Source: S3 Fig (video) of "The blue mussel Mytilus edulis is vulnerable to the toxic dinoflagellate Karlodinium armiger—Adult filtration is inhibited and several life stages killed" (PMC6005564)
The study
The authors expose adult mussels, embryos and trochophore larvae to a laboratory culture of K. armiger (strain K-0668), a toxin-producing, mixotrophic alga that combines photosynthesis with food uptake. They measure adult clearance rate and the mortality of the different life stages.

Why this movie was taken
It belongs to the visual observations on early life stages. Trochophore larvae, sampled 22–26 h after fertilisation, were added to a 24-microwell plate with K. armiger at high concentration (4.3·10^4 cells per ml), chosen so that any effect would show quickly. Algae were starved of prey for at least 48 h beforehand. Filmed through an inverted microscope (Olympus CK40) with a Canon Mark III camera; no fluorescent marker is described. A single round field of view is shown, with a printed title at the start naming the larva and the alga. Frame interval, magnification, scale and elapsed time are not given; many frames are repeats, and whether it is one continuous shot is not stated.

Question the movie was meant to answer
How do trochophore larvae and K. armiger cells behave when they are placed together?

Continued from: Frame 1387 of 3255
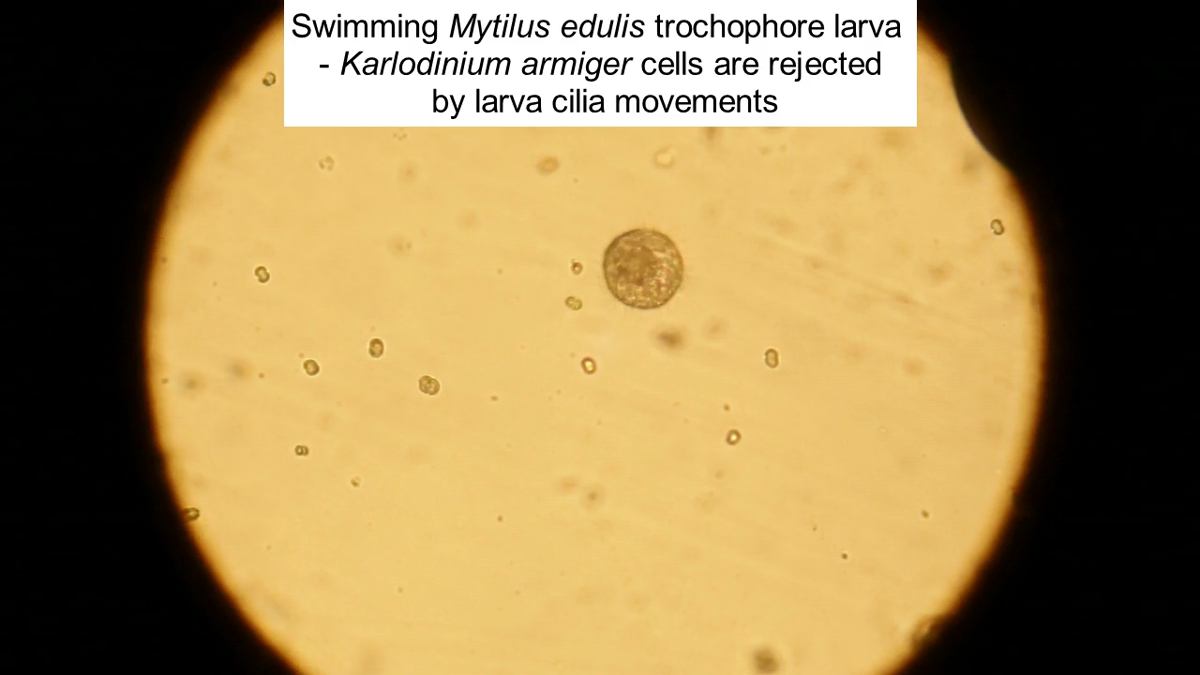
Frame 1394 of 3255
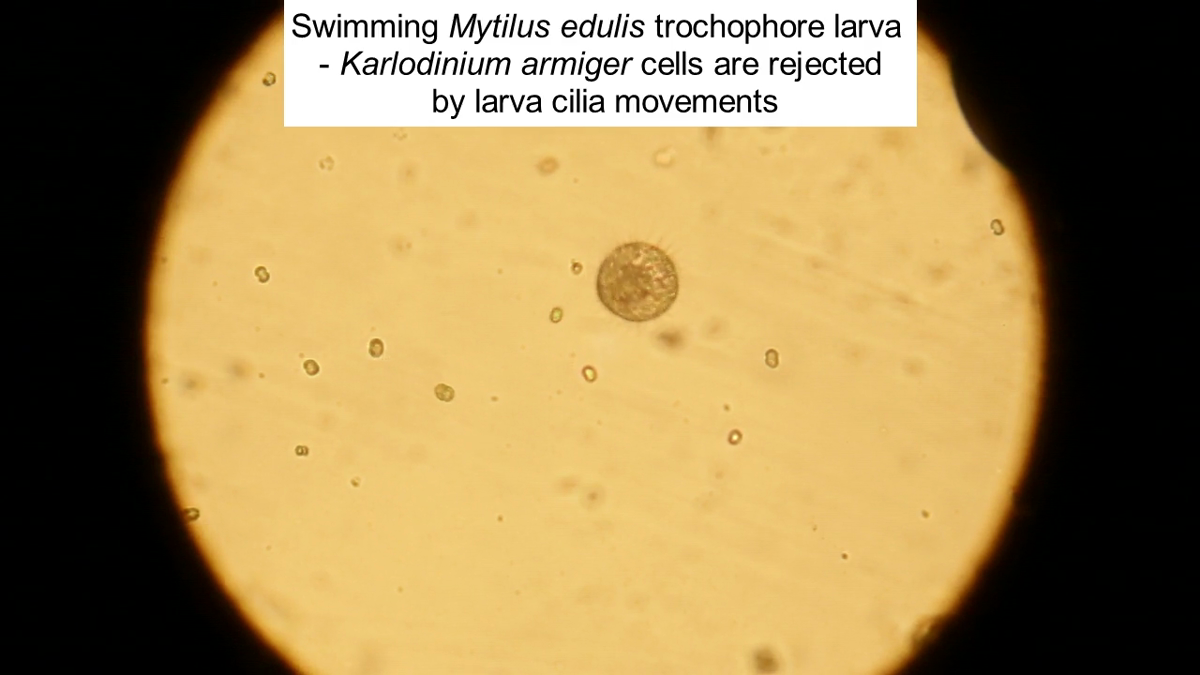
The swimming *Mytilus* trochophore still keeps *Karlodinium* off its surface, even while it moves toward them. The larva shifts by roughly a sixth of its width toward the nearest algae. It also turns, since its granules rearrange and a group of longer cilia comes into view on its trailing side, possibly an apical tuft or part of the prototroch.

The nearest alga turns and is displaced outward by more than its own length, so its gap from the larva widens despite the larva's advance. A second alga shifts slightly away too, while the small particle beside the larva stays put, probably resting on or stuck to the well floor. Water pushed by the beating cilia and advancing body would explain this, but the nearest alga's own swimming could contribute.

A larger *Karlodinium*, perhaps a pair or dividing cell, moves somewhat closer from several larval widths away, well outside any obvious repulsion. This suggests that the protection is local flow, not a general deterrent.

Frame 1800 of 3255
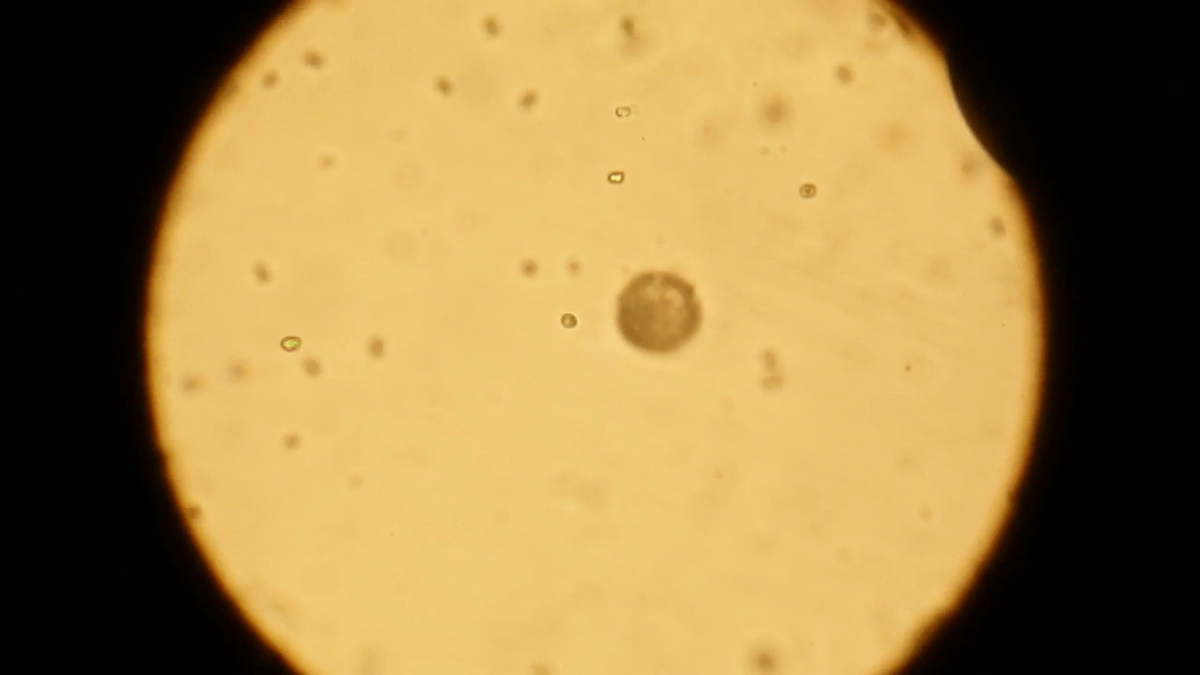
The *Mytilus* larva stays intact and free of attached *Karlodinium*, but it turns and wanders on the spot more than it travels. It strays by up to about half its width, repeatedly reversing, while its granules rearrange and cilia show at different parts of its edge. Continued ciliary beating explains this best. A healthy trochophore would normally swim away, so this one may be held near the well floor or already weakened by toxin; neither is shown.

Algae come within about one or two of their own lengths, including a closely paired couple that may be two cells or one dividing. None is still there at the next view, which fits rejection by cilia, though their own swimming could also carry them off. The bump sometimes seen at the larva's lower edge is a fixed blurred object it overlaps, not attachment.

Many *Karlodinium* keep their exact places, probably resting on the floor, while refocusing reveals others in a different plane. Only part of the dense population is therefore actively meeting the larva.

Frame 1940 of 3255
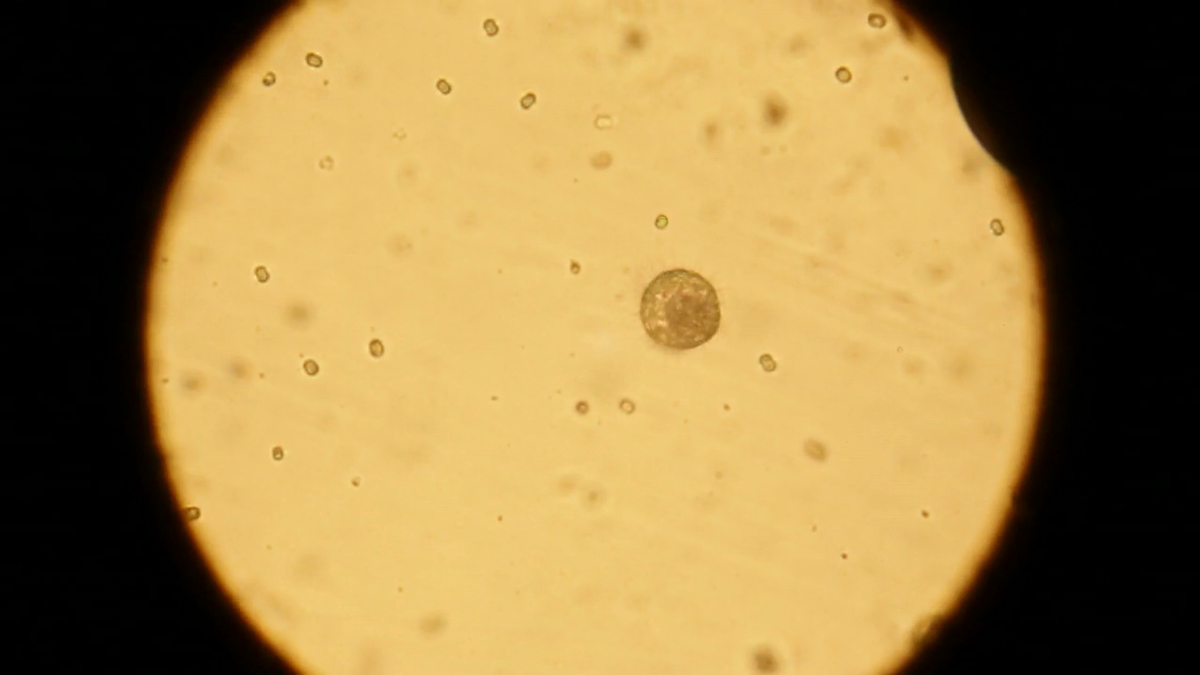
The *Mytilus* trochophore keeps turning, and its surface stays unoccupied even after an alga reaches it. One larger *Karlodinium*, probably a single cell, swims a nearly straight course to the larva and appears to touch its flank. It advances less there, then emerges beyond the larva's lower side and speeds away. Beating cilia may have slowed and deflected it, but alga and larva are not equally sharp, so it may have passed above or below without contact. Either way, it does not attach.

Two smaller algae glide slowly from the same flank to below the larva, nearly in parallel and increasingly distant from it. Ciliary flow could carry both, although their steadiness also allows swimming or general drift. Another alga, probably one that lay to the side, speeds up toward the larva and ends about half a larval width away.

The larva still shifts back and forth, with rearranged granules and short cilia visible around its edge. It therefore remains active and intact, while its confinement is unexplained.

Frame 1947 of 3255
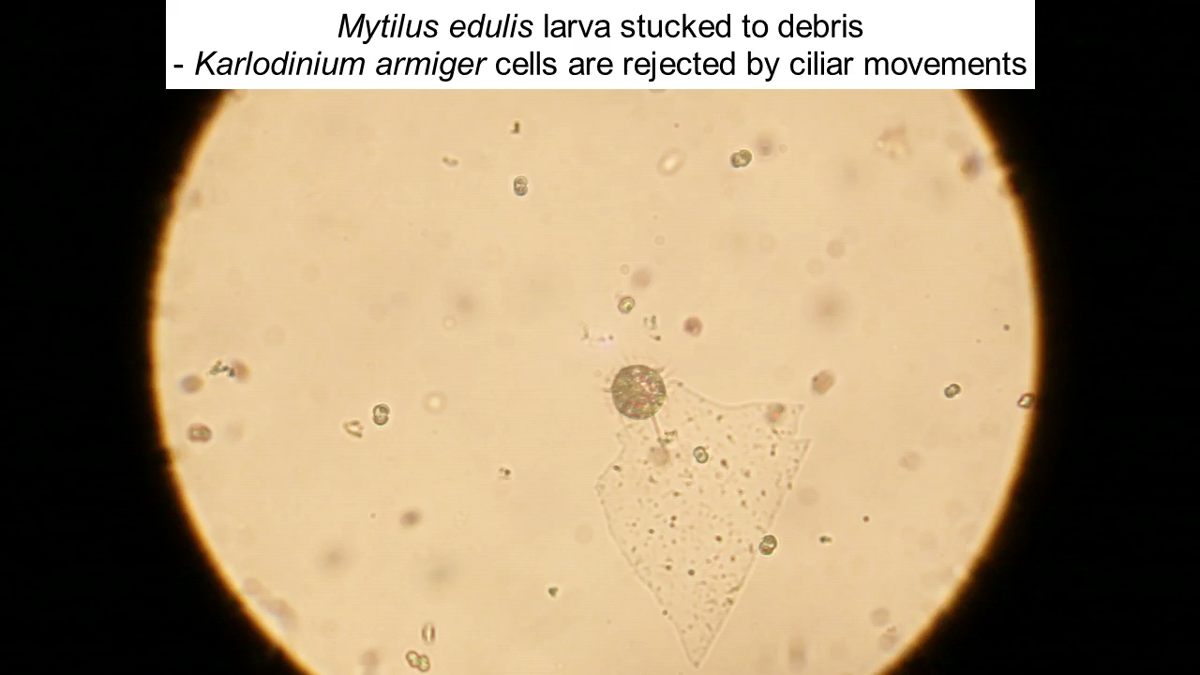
The movie cuts to another *Mytilus* larva, and this one separates ciliary defence from swimming: the title says it is stuck to debris, yet its cilia still reject *Karlodinium*. The body lies at the corner of a thin, granular, angular sheet of unknown origin. A straight strand runs from the larva over the sheet, perhaps a ciliary tuft caught on it or a mucus tether.

The larva is rounded, densely granular and about three alga widths across, with long cilia fanning from its free side and no alga clearly attached. One alga lies roughly one and a half larval widths off, and others lie over or under the sheet, including a defocused one near the strand's tip. A held larva whose cilia beat would push water past itself instead of moving forward, which could sweep algae aside, or draw some nearer. So far, however, the new scene shows no visible movement, so neither beating nor rejection can yet be judged.

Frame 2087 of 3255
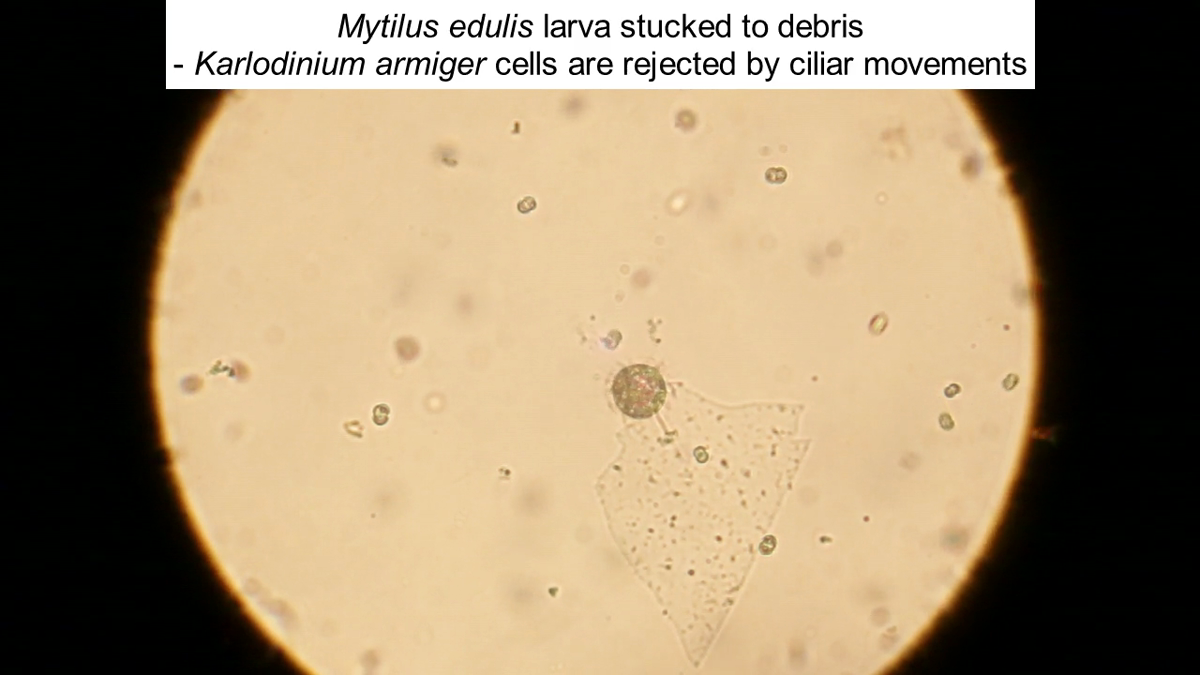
The held *Mytilus* larva is probably still driving water with its cilia, and one *Karlodinium* repeatedly fails to cross the last short gap to its free side. The alga comes within about half a larval width of the surface, is displaced back outward, then hovers and shifts sideways before approaching again. It turns throughout, but never settles on the larva. Such a to-and-fro path suits a swimmer caught between its own flagellar thrust and fluctuating ciliary flow, though probing or avoidance by the alga could look similar.

Small particle clusters beside it change arrangement without being swept off, perhaps jostled by the current while loosely held in mucus. Farther algae resting on the sheet keep their places, so any disturbance is local.

The larva stays anchored by its strand while its granules and fringe change appearance, consistent with slight turning and beating. The defocused body near the strand's tip drifts away gradually, so it was probably not attached. Rejection is now plausible, but this alga remains close by.

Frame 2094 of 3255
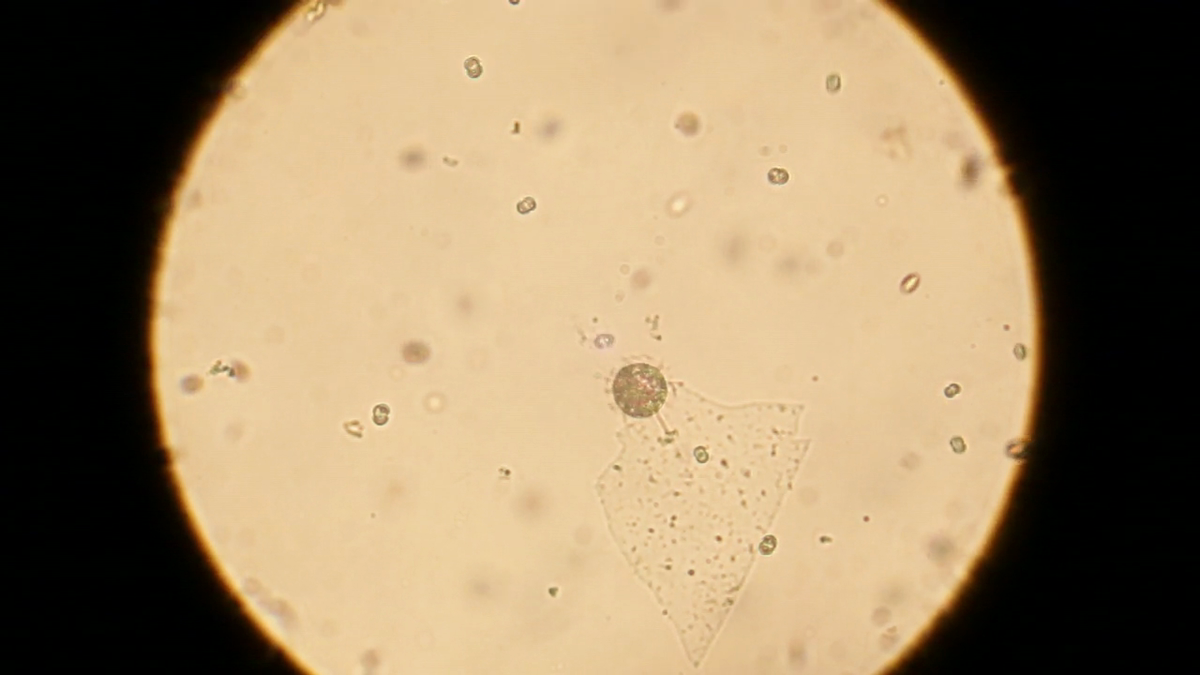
The *Karlodinium* nearest the held larva still fails to close the gap. It slips sideways by roughly a third of its length and turns, from a comma-like outline to an oval one, while staying about half a larval width from the ciliated surface. This extends the earlier stalemate, but a shift this small cannot separate ciliary push from the alga's own hovering. The larva stays anchored by its strand, with only slight changes in its granules and fringe, so this interval adds little about its beating.

Well away from the larva, the algae behave individually. An elongated cell about four larval widths off swims roughly two of its own lengths farther away, while two near the field's edge move about one length in different directions, one of them leaving a neighbour that stays put. Such divergent paths suit flagellar swimming, not bulk flow or a common response to the larva. Several other algae, including two on the sheet, remain in place, so swimming and resting cells still coexist.

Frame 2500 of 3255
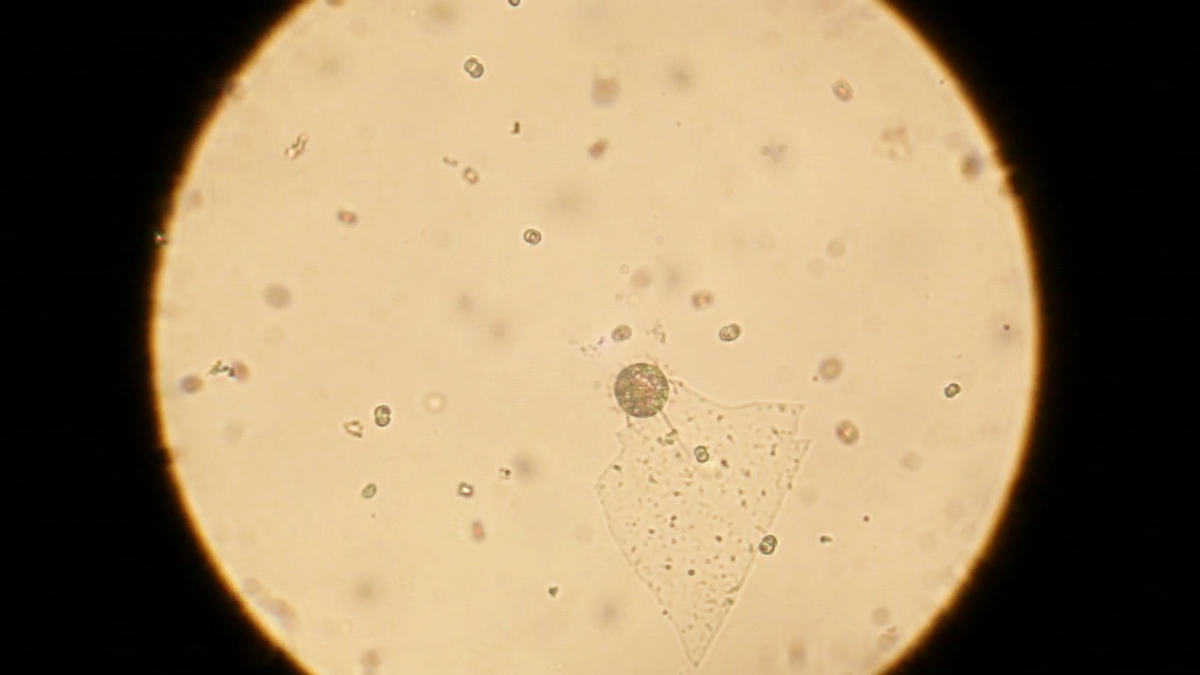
The held *Mytilus* larva repeatedly draws in and throws back the same *Karlodinium*. One alga can be followed at its free side through almost the whole interval: it is carried out to about one larval width, drifts back in, retreats, comes closer again near frame 2197 and is displaced outward with a changed focus. It then hovers for about 150 frames before its deepest approach, near frame 2401, to less than a third of a larval width from the surface. It moves out about twice as fast as it had come in, and is approaching yet again at the end. Slow entry and quick ejection fit a ciliary pump that draws water toward the larva and sweeps it off along the surface, better than an alga hovering by its own choice, although active avoidance could add to it.

Other cells meet the same fate. One streaks up to the larva's sheet side, reaches the ciliary fringe and is more than half a larval width away by the next view; another comes close to the free side and is displaced outward.

A further alga glides in from more than four larval widths away to about one and a half, faster in the last stretch. In other ciliated larvae, anchoring turns swimming thrust into a current that strengthens near the body, which would explain this. Algae on the sheet stay fixed, arguing against general drift. No alga attaches.

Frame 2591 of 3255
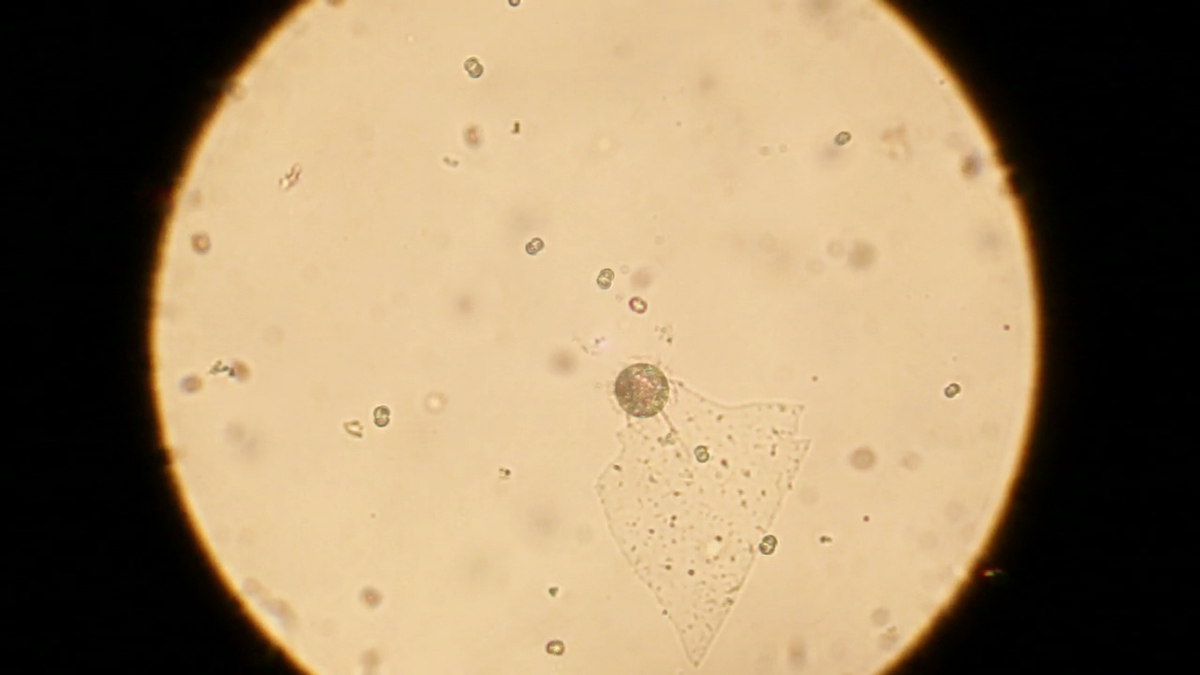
The held *Mytilus* larva rejects two *Karlodinium* in quick succession and one of them twice. The cell that had been cycling at its free side dips to about a third of a larval width from the surface, and by the next view is outside again and in a different focal plane, as if flung outward and lifted. The alga that had glided in from farther away does the same a few frames later on the other shoulder, reaching a similar gap and then being displaced by more than half a larval width. It lingers, turns, drifts in again to about half a larval width, and is once more outside and defocused by the end, about one larval width away. The first cell remains hovering farther out.

The same sequence in different cells, with the same change of focal plane, supports a current that draws water in and throws it off upward at the ciliary band. Avoidance by each alga remains possible, and a third cell swims straight past and away, so departure can also be active. A defocused body crosses over the larva's edge and leaves along the sheet without attaching.

Nearby particle clusters keep their places but change arrangement, probably jostled while stuck to the floor or held in mucus. The larva remains intact and anchored.

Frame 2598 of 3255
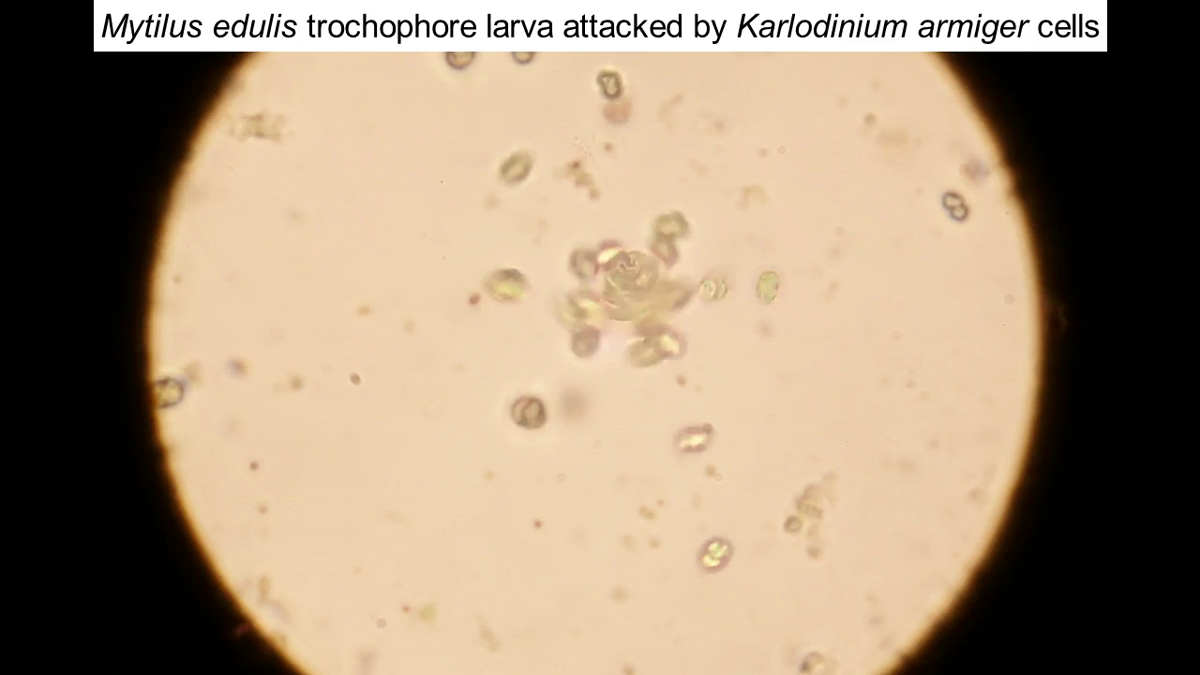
The movie cuts to another *Mytilus* larva, and here roughly eight *Karlodinium* crowd around one body, several pressed against it or overlapping it, with a few more close by. The title calls this an attack. In other work on this species, cells gather on prey, drawn by chemicals leaking from it, and feed together through peduncles. That would explain such a dense ring when other algae in the field are scattered, but no peduncle or inward movement is visible yet.

The central body is about two alga widths across and its contents are smeared into curved streaks, as are some algae beside it, while resting cells nearby are sharp. It is therefore probably spinning, and a spinning trochophore must still have beating cilia. The smearing and the overlying algae hide its surface, so neither its granules nor its ciliary fringe can be judged. It is smaller, in alga widths, than the larvae that stayed free of algae, which were three to five alga widths wide. It could have lost tissue or simply be partly hidden; its earlier history was not filmed.

